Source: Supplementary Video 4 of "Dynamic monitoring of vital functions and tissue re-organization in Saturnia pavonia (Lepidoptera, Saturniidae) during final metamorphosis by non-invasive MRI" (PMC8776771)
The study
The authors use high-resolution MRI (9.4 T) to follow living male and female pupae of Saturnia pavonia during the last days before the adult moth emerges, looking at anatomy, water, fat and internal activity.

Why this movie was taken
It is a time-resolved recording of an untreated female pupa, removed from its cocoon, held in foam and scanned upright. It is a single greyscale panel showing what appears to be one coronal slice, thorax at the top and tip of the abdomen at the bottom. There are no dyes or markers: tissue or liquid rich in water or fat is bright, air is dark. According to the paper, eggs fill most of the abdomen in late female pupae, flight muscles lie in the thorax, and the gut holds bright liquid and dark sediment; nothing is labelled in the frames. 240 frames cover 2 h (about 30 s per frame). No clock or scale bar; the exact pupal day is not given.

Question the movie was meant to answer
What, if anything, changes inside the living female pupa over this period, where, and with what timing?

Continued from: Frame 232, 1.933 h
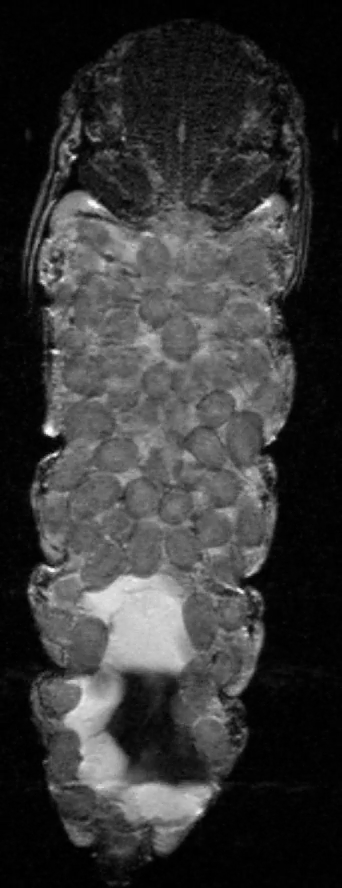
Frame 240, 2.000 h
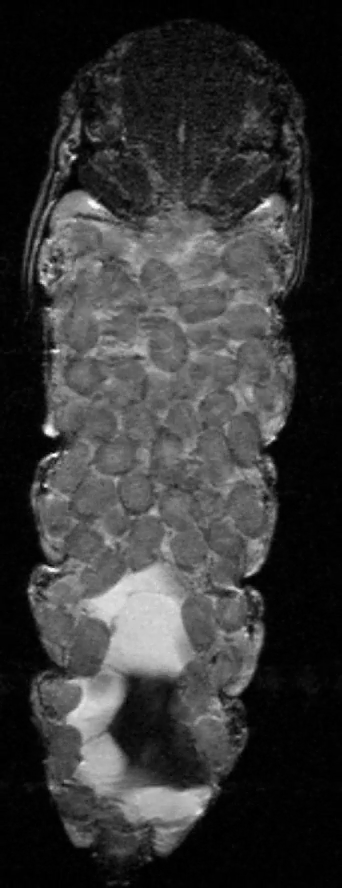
The pupa ends the recording with her hindgut outline settled and her eggs still moving. Until about 1.967 h change is mostly gradual: eggs shift and fade behind the waist, and an elongated egg appears on one flank. A faster step follows by 1.992 h. That egg merges into its surroundings, a larger oval profile replaces the midline egg, and eggs rearrange back to the hindgut's head end. This comes about eight to nine minutes after the last onset, so a weak or beginning bout is possible, although stronger local pumping would also fit.

The bright cap now peaks headward between the displaced eggs, while the arch and main pool beneath barely change. This favours a membrane separating the two, with the cap being haemolymph or another gut compartment.

Over two hours, irregular abdominal bouts, probably contractions, overlie two more persistent movements whose drivers remain unseen: eggs shifting in the front, and the hindgut sediment bobbing along the body axis. The sediment stays largely unmixed, though its top has ended lower than in the early rests; no voiding is visible, and the flight muscles hold still, at least at this time resolution.

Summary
The late female pupa has a rigid outer case around a soft, fluid-filled abdomen, so muscle contraction there can shift haemolymph, eggs and gut without changing the body outline. Eggs pack the abdomen and press on a large sac, probably the hindgut's rectal sac, holding bright liquid and dark sediment; in another moth, Manduca, this sac enlarges in the late pupa and collapses when meconium is expelled (PMC4900654). The abdomen alternated between rest and sudden rearrangement. Bouts began near 0.12, 0.21, 0.36, 0.51 and 0.64 h, the fifth lasting five to six minutes, then near 0.90, 1.05, 1.17, 1.24, 1.39, 1.58 and 1.84 h, with weak activity near 1.72–1.75 h and perhaps a bout from about 1.97 h. Eggs often kept their new places afterwards. Abdominal contractions probably drove the bouts, with gut muscle perhaps helping. Between bouts, eggs behind the waist moved in their own steps, and the sediment bobbed along the body axis while flanking eggs held still. Its top ended about a quarter of an egg's diameter farther tailward than in the first minutes. The sediment stayed largely unmixed, no voiding was visible, and the flight muscles held still.

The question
The movie answers partly. Where and when are fairly clear: eggs and gut outline change throughout the abdomen in bouts lasting one to six minutes, while thorax and segment outlines stay fixed, ruling out whole-body slipping. Comparing 0.000, 0.636, 0.946, 1.414 and 2.000 h shows different egg arrangements and hindgut shapes; 0.619–0.661 h shows a bout building, 1.841–1.858 h motion followed by settling, and 1.824–1.883 h the side pool reopening. A flickering midline streak in the thorax, with evenly spaced copies across it, indicates pulsing flow, probably in the aorta, but 30 s frames give no heart rate. The cause of the bouts is not shown. One slice cannot separate egg displacement from passage through the plane, measure gut volume, or identify the muscles.

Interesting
First, bouts began roughly six to nine minutes apart early on, then 4 to 16 minutes apart. They may be breathing movements: in male pupae filmed for the same study, air sacs are compressed every few minutes in what the authors label active ventilation. They may equally stir haemolymph, as bursts of abdominal contraction do in mosquitoes (PMC2944847). I am confident of the bouts, not of their function. Recording carbon dioxide release and abdominal muscle activity together, outside the scanner, would test this.

Second, the sediment's upper and lower edges moved together by up to a quarter of an egg's diameter between bouts, for example at 0.93–1.03 h, while neighbouring eggs stayed put; front eggs also jumped alone near 0.42 h. Gut-wall contraction or heart-driven haemolymph could cause the first, local pumping the second. The movements are clear, their drivers are guesses. Faster, heartbeat-gated MRI could test them.

Third, an arched boundary in the upper liquid was lost during bouts and returned at 1.665, 1.858 and 2.000 h, suggesting a lasting membrane. It could be gut wall, with haemolymph outside, or a fold between gut compartments. I am moderately sure of a membrane, unsure of its identity. Three-dimensional MRI followed by histology of the same pupa would decide.

